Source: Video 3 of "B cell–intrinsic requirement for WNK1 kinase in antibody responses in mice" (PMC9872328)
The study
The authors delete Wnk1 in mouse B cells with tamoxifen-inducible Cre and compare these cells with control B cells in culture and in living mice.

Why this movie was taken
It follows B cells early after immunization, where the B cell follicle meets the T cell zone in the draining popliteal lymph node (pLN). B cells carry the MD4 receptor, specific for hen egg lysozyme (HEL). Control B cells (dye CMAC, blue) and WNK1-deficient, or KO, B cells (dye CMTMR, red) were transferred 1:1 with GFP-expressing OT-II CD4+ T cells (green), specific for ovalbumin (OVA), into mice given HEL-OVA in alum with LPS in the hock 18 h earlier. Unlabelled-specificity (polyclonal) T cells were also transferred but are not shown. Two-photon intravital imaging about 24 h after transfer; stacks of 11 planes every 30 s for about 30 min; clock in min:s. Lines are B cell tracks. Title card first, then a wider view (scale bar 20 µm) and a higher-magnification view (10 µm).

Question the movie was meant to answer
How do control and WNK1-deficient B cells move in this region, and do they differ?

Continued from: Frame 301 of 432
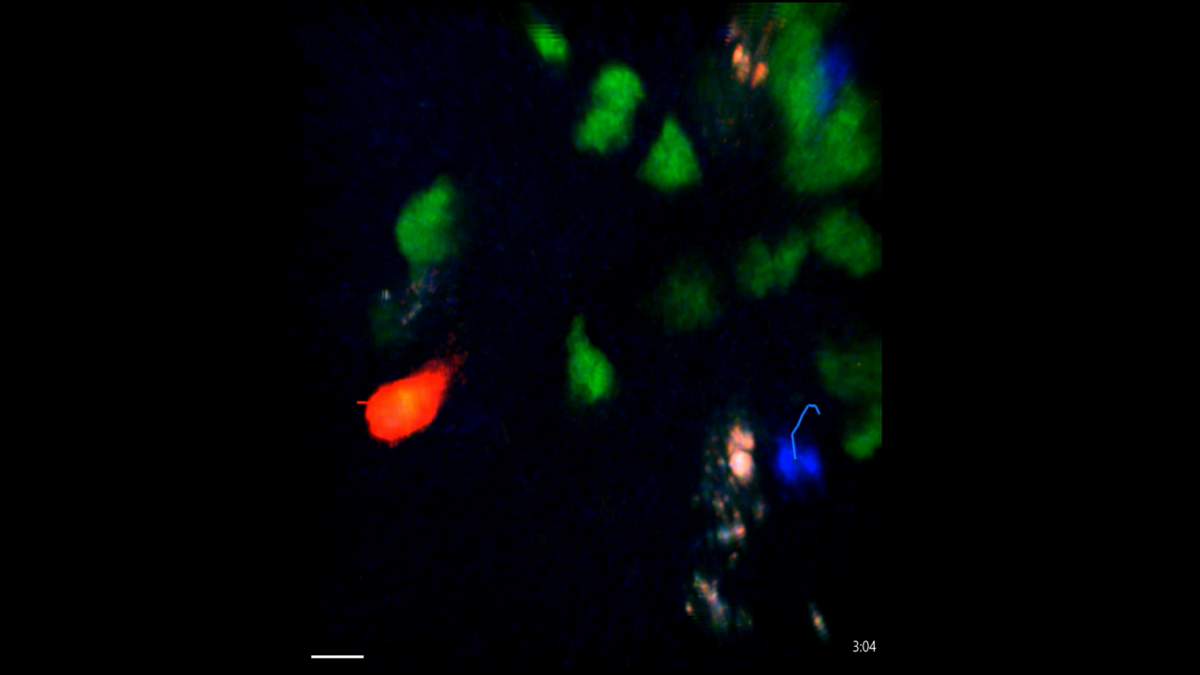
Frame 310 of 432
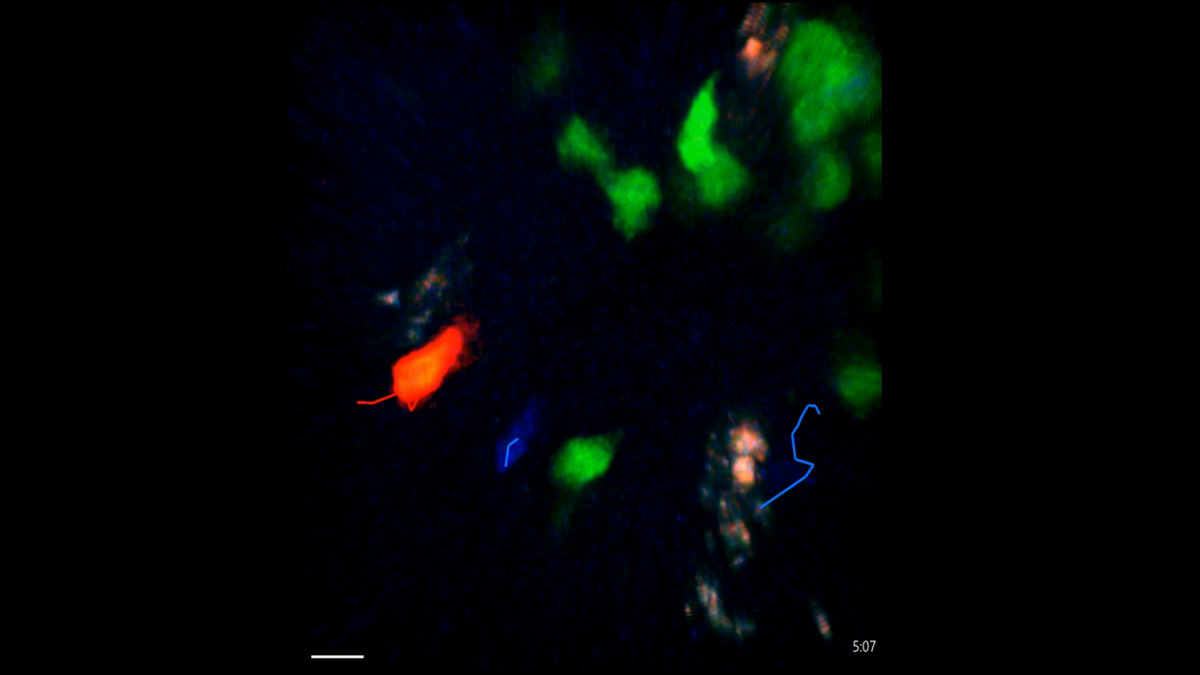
The WNK1-deficient B cell advances in a stop-and-go way, with its front extended but its body slow to follow. From 3:04 to 4:05 it shifted only about 2 µm and became a broad wedge, although its fringed protrusion persisted. Its rear then drew in, and the cell narrowed and moved about 7 µm by 5:07, passing close to the autofluorescent cell. A delayed rear release could reflect lingering integrin adhesion, so my earlier note discounted anchoring too readily; weak force at the front or a tight gap could look the same. No T cell is attached, since the one it met crawled off and faded by 4:36, so T cell engagement does not explain the pause.

A control B cell emerges from depth nearby, elongating within a few micrometres of an OT-II cell. It matches the fast control seen in the wider view, strengthening the case that this is the same recording. The bright control's track lengthens about 10 µm in the last 30 s as its dye signal nearly vanishes, so it is probably leaving the imaged depth.

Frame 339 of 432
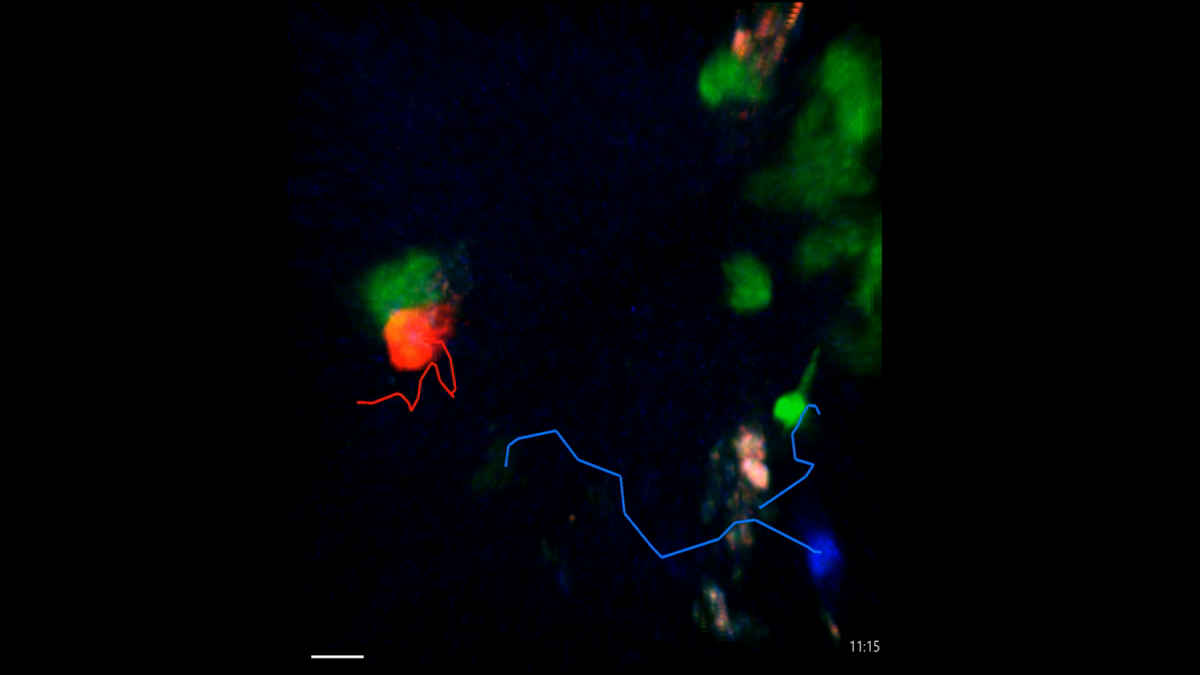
One control B cell travels and lets its T cell go, while the WNK1-deficient cell stays local. The control was against an OT-II cell at 5:37–6:08 and clear of it by 6:39. It covered roughly 70 µm by 10:13 (about 14 µm/min), passing the autofluorescent cells, then nearly stopped.

The deficient cell covered about 25 µm of path (about 4 µm/min) but ended only about 5 µm from its start. Its one fast run came between 8:11 and 9:12, when it moved about 9 µm sideways, rounded up and came to rest against the autofluorescent cell. What probably is the same OT-II cell closed a gap of about 5 µm and reached its rear by 8:41, following it. This B cell can thus briefly match a control's speed, but the run did not last. The T cell then worked round to the opposite side by 11:15 while the B cell barely moved. This longer encounter could be antigen recognition, but it could also be scanning or depth overlap. The B cell was already slow before contact.

Its fringe stayed on one side while its body moved across and then away from it, so my earlier reading of the fringe as its leading protrusion was too firm. Poorly coupled protrusion or lingering adhesion remain possible explanations.

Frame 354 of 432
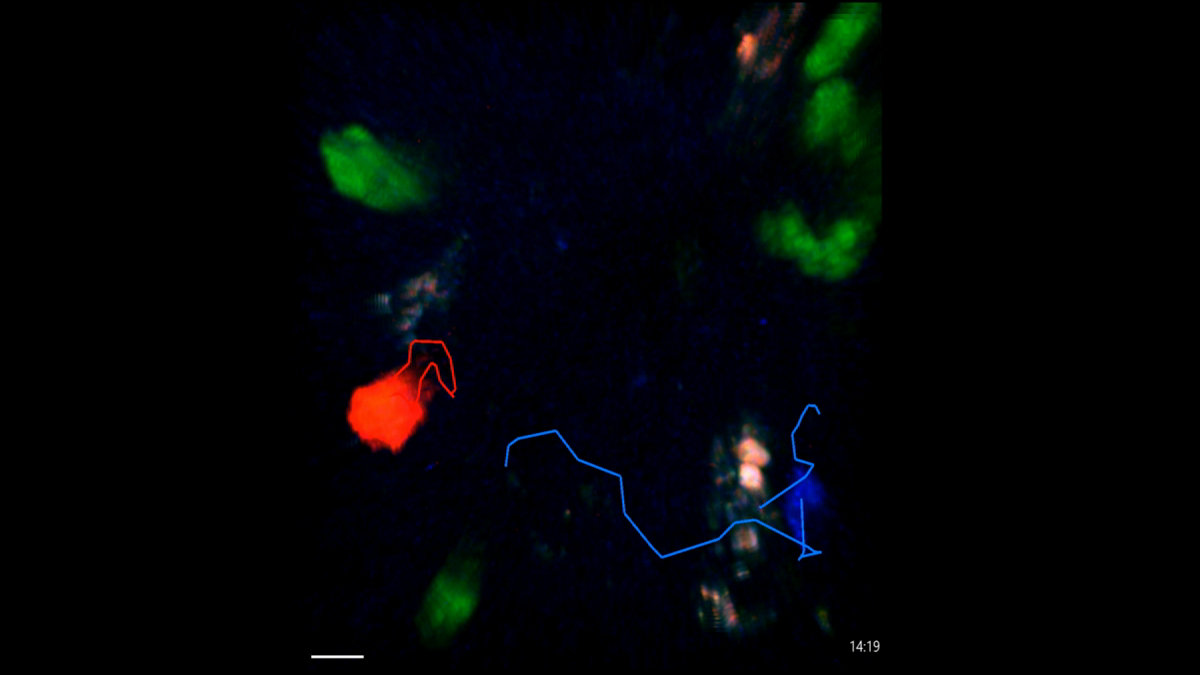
The WNK1-deficient B cell and its helper T cell part in opposite directions, so their encounter of a few minutes looks like scanning rather than a stable cognate pair. By 12:16 the OT-II cell's body had moved off beyond the autofluorescent cell, and by 14:19 it was about 45 µm away. The B cell barely shifted at first, stretched by 13:18, then moved about 9 µm in the last minute and rounded up. It is back beside its starting point, so it can move quickly in bursts but gains little distance.

Its fringe now trails as a dim tail. The body elongated away from it before the rear pulled free, which fits slow uropod release, perhaps through lingering integrin adhesion, though weak forward force could look similar.

The control also lingered for two minutes, then reversed about 10 µm with no T cell attached. Both cells averaged roughly 5 µm/min here, so the two differ in how far they explore rather than in speed over every interval.

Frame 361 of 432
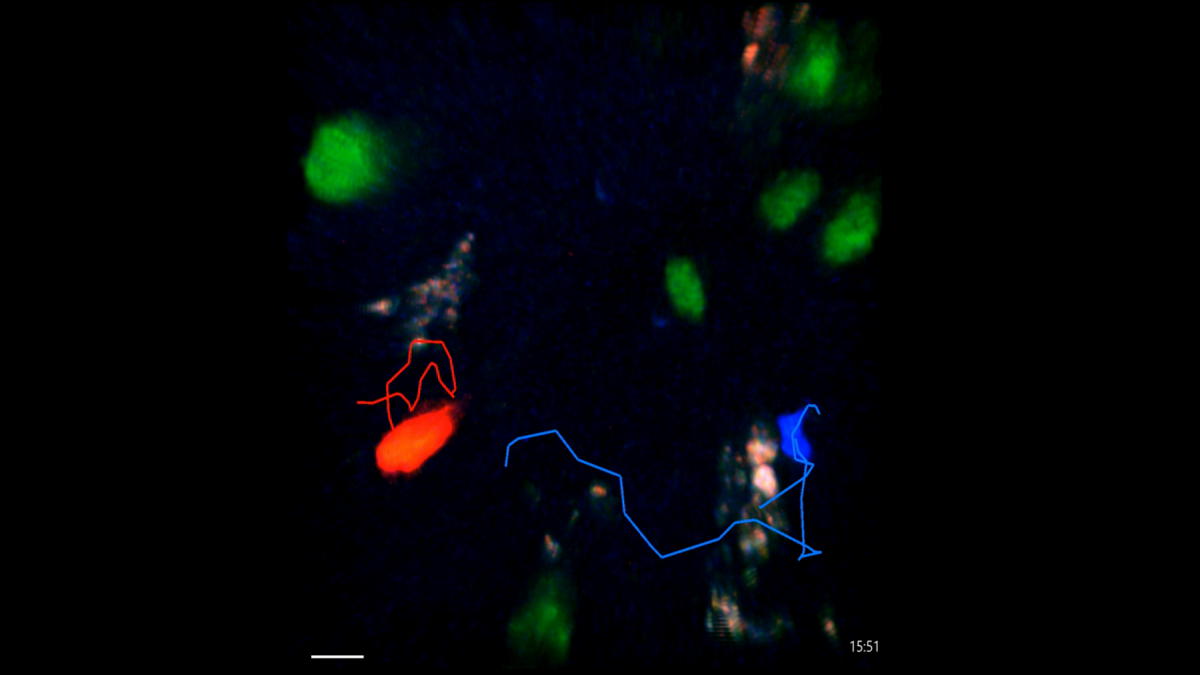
The WNK1-deficient B cell first carries on away from its starting point, then turns back on itself. It stretched with its body almost in place by 14:50, shifted about 4–5 µm by 15:20, then drew in its outer end by about 4 µm while the fringed end held still. Shortening toward that end could mean polarity is reversing, or that the fringe is anchored; my earlier reading of it as a trailing uropod was too firm. No T cell touches it, and its former helper has rounded up far away.

The control covered about 13 µm (roughly 8–9 µm/min against about 6) and brightened, probably rising into the imaged depth. It runs back along part of the route left by the first control, so both probably used the same gap beside the autofluorescent cells. It too has no T cell attached.

Among the OT-II cells, a crescent at 14:19 resolved by 14:50 into two similar bodies. Two separate cells already lay there at 13:48, so this is a brief contact between neighbours rather than a division.

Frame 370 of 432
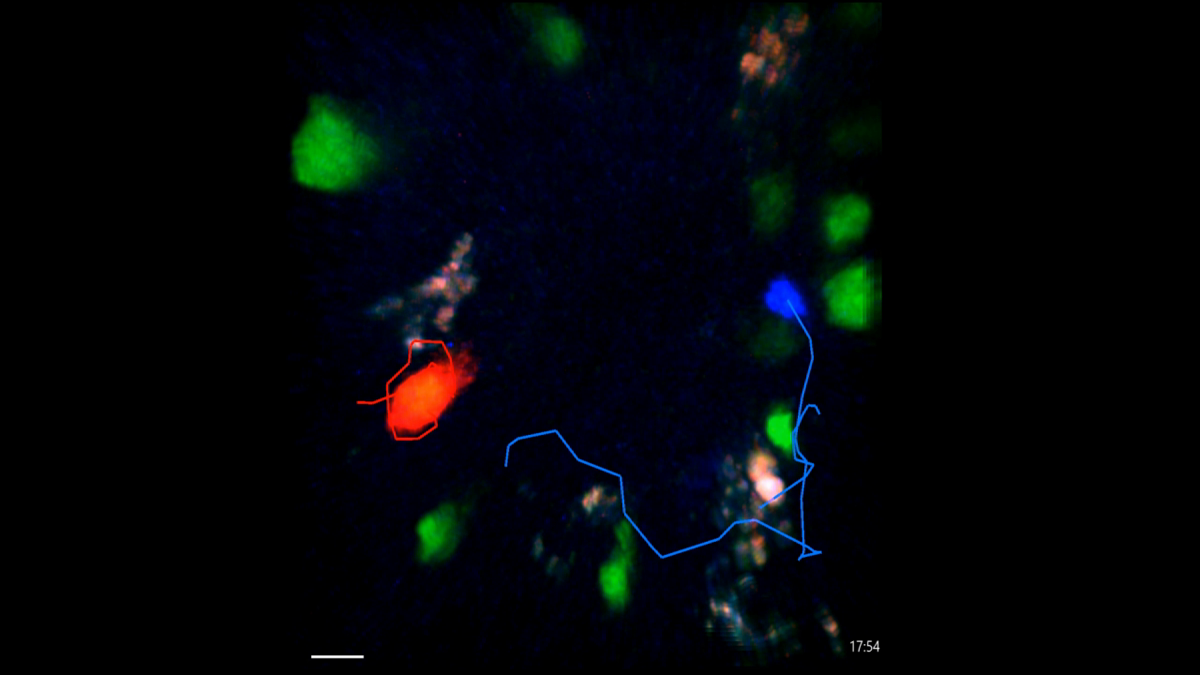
The control B cell resumes fast, directed crawling while the WNK1-deficient cell doubles back. The control covered about 27 µm in 2 min (around 13 µm/min), left the autofluorescent cells and slowed only near 17:23. There it became forked, then turned with one lobe leading and the other drawn in, as if one of two competing protrusions had won. It now lies a few micrometres from a bright OT-II cell and against a dim, probably deeper one, so contact is possible but not shown.

Another OT-II cell crawled up the same gap at similar speed, but about 25 µm behind. That favours a shared path, perhaps along stroma, over a pair.

The deficient cell moved about 9 µm, most rapidly in the first 30 s (around 5 µm/min overall), recrossing its earlier track with no T cell attached. Its fringed end advanced with the body, so the earlier shortening was probably polarity reversing rather than the fringe being anchored. Its limitation here looks like slowness plus repeated reversals.

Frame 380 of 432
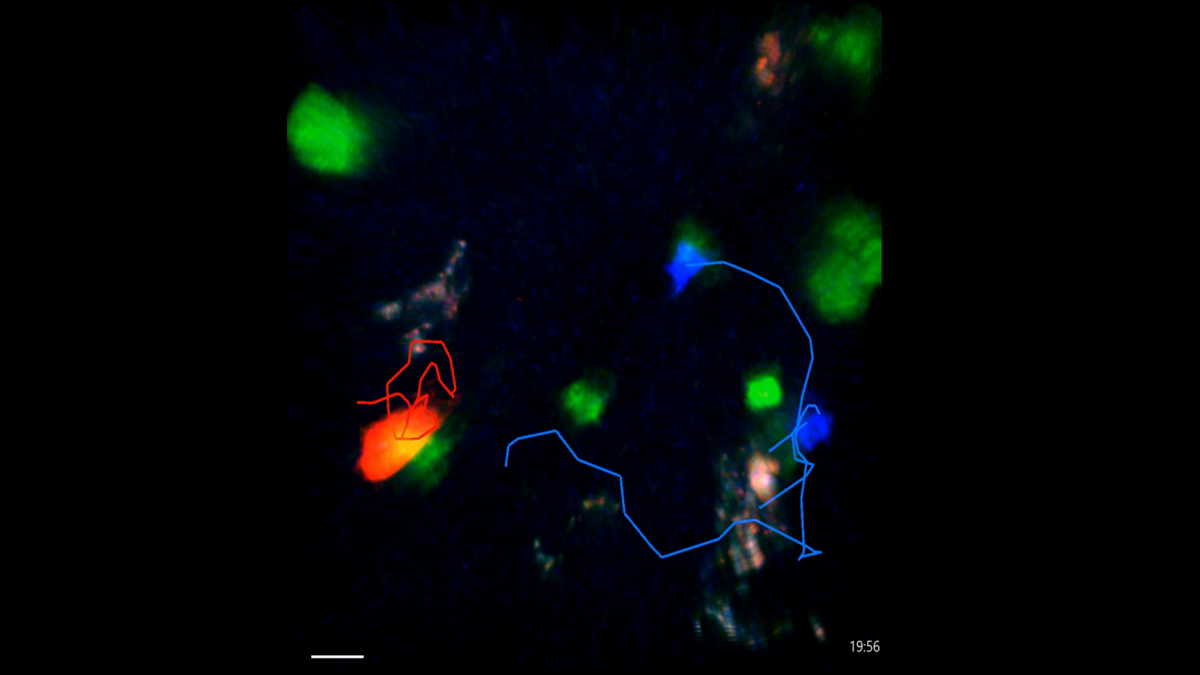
The control B cell keeps crawling fast and comes against a helper T cell. It turned away from the bright OT-II cell it had approached and covered about 20 µm in 2 min (roughly 11 µm/min). Dim T cell signal lay beside it at 18:55 and 19:26, on changing sides, and clear overlap appears only at 19:56. Several dim T cells lay along its path, so this may be a run past different cells rather than one partner carried along; a cognate pair cannot be claimed yet. The B cell tapers into points as it turns, perhaps as protrusions compete for direction. A second control emerged from depth by 19:56 in the shared gap, again fitting a common path.

The WNK1-deficient cell reversed again, its fringed end trailing, and moved about 9 µm (4–5 µm/min). An OT-II cell elongated, crawled about 15 µm, touched its flank by 19:26 and overlapped it by 19:56. Both cells closed the gap, so this is not merely a T cell finding a stationary B cell; whether they stay together remains to be seen.

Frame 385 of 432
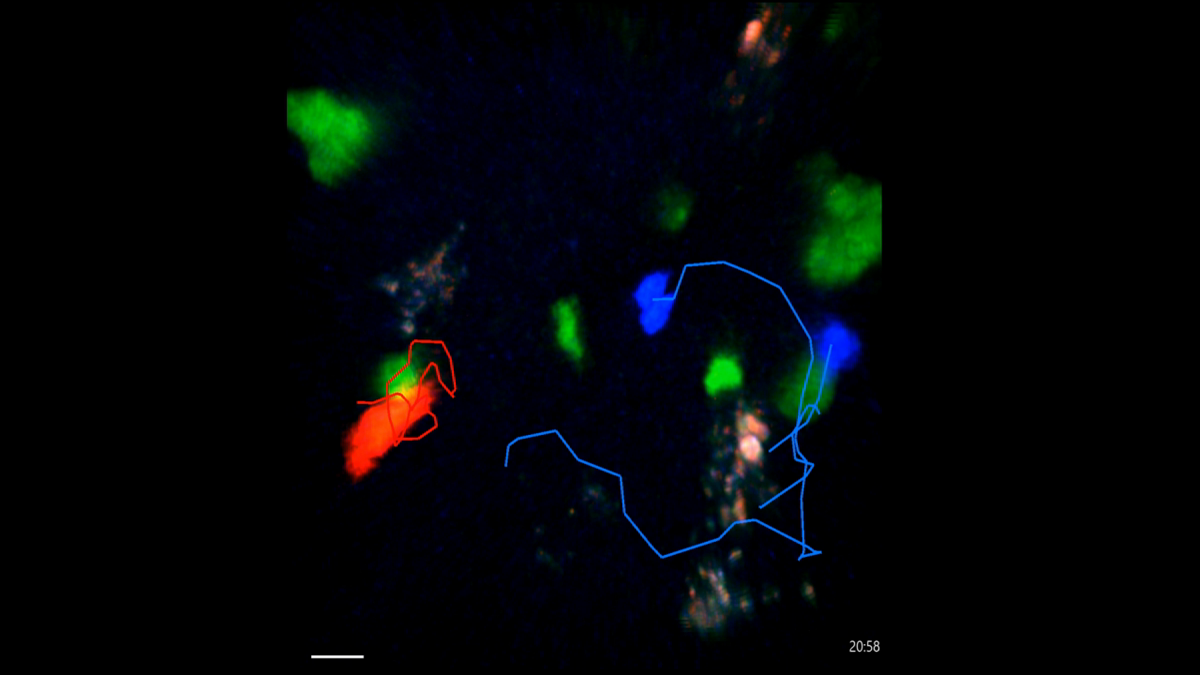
Two control encounters now diverge: one loosens while another becomes a more convincing pair. The first control moved away from its dim T cell, still touching it at 20:27 but with about 18 µm between their centres by 20:58, so this contact probably lasted only a minute or so. The second control advanced with an OT-II cell stretched out behind it, touching or overlapping at 20:27 and 20:58. That trailing arrangement fits a B cell pulling a cognate partner, probably held by peptide–MHC recognition and integrins, though a minute is short.

The WNK1-deficient cell lengthened and narrowed but shifted only about 3–4 µm. Its OT-II cell did the moving, passing from its flank across its body to the opposite, fringed side, over 10 µm relative to the B cell. This could be scanning for antigen or passage at another depth; contact persists, but the B cell is not leading.

Nearby autofluorescent cells moved roughly 3–6 µm late in the interval, so tissue movement could account for the deficient cell's shift and inflates the controls' speeds.

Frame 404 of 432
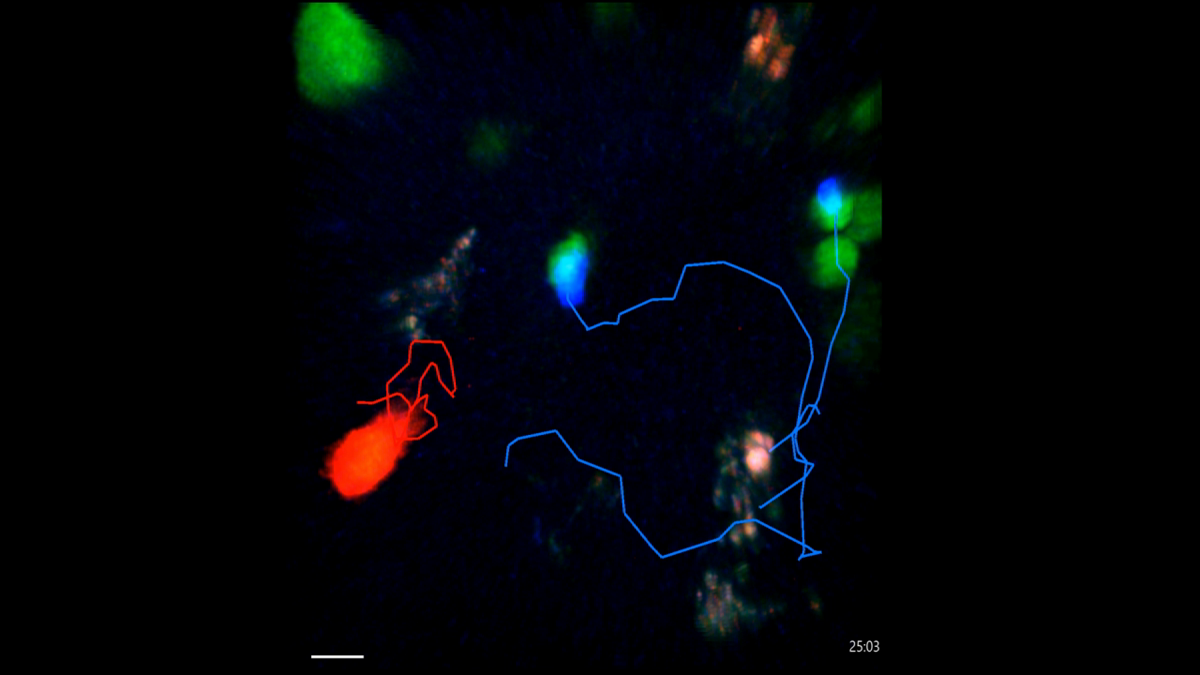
The second control B cell pulls ahead with helper T cells behind it, while the WNK1-deficient cell loses its T cell and goes almost nowhere. That control advanced about 25–30 µm in 4 min, mostly before 23:00 as it passed through an OT-II cluster at 21:59–22:30, then slowed once it emerged with T cells at its rear. By 25:03 one overlaps it and another lies just behind. Persistent trailing supports a cognate pair, but the cells merged in the cluster, so the partner may have been exchanged, as could happen if T cells compete for a presenting B cell.

The first control slowed to about 6 µm/min, gaining some 15 µm by 24:02 with no T cell attached and almost pausing around 23:00. It stretched toward a dim OT-II cell, then turned and moved about 8 µm. It now overlaps a T cell, probably that one, though the contact is too new to judge.

The deficient cell's T cell slid off its fringed side by 22:30 and was lost from view by 23:31, favouring scanning. The B cell shifted only about 5–6 µm, at under 3 µm/min, with its fringe trailing. Its slowness outlasts T cell contact, which again favours a motility defect in this cell.

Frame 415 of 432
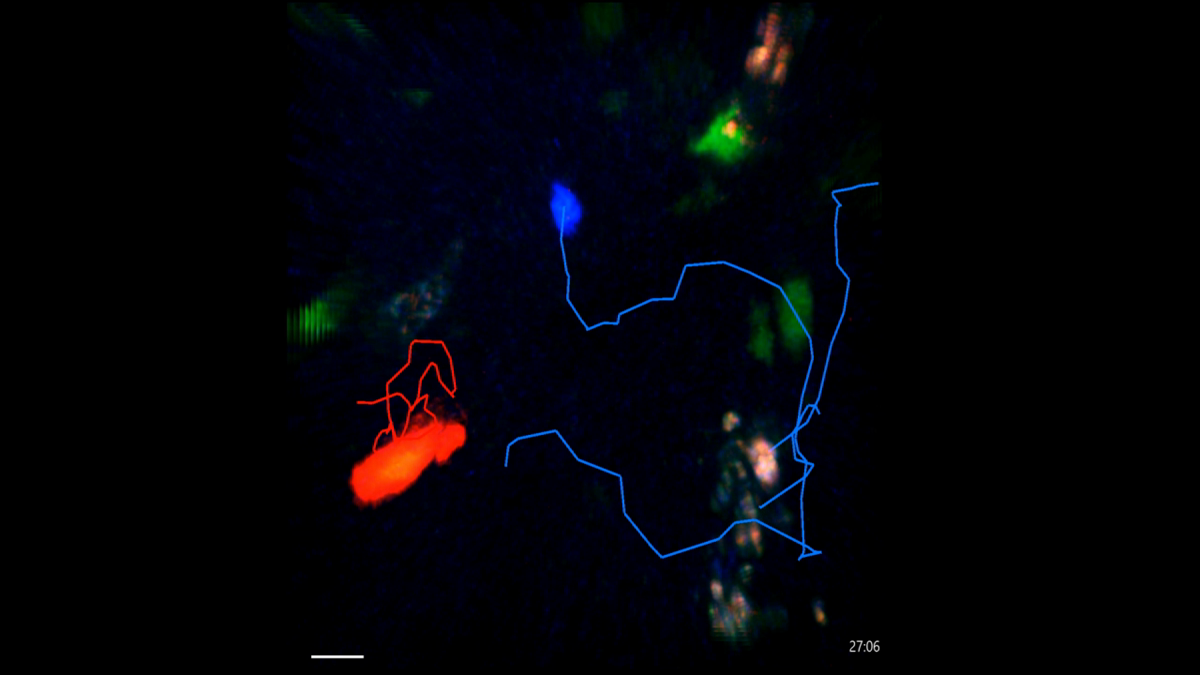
The first control B cell and its T cell separate, so this contact was probably scanning rather than a lasting cognate pair. The OT-II cell stretched away by 25:34. What is probably the same cell lay about 25 µm off by 26:35 and over 30 µm off by 27:06. The control kept to the heading it had taken at its last turn, at about 6–7 µm/min, splitting into two lobes by 26:35 and then regaining a single outline, as if competing protrusions had resolved.

The second control had left this enlarged field by 26:04, its track turning sharply as T cells remained near the turn. In the wider view of the same minutes it moves on with an OT-II cell still behind it, so that pairing survived the turn.

The WNK1-deficient cell, with no T cell attached, crept only a few micrometres, then showed a blunt lobe about 6 µm wide on its fringed side at 27:06. This could be a new leading protrusion or a bleb beginning another reversal. A neighbouring autofluorescent cell dimmed simultaneously, so a depth shift may have revealed part of the lobe.

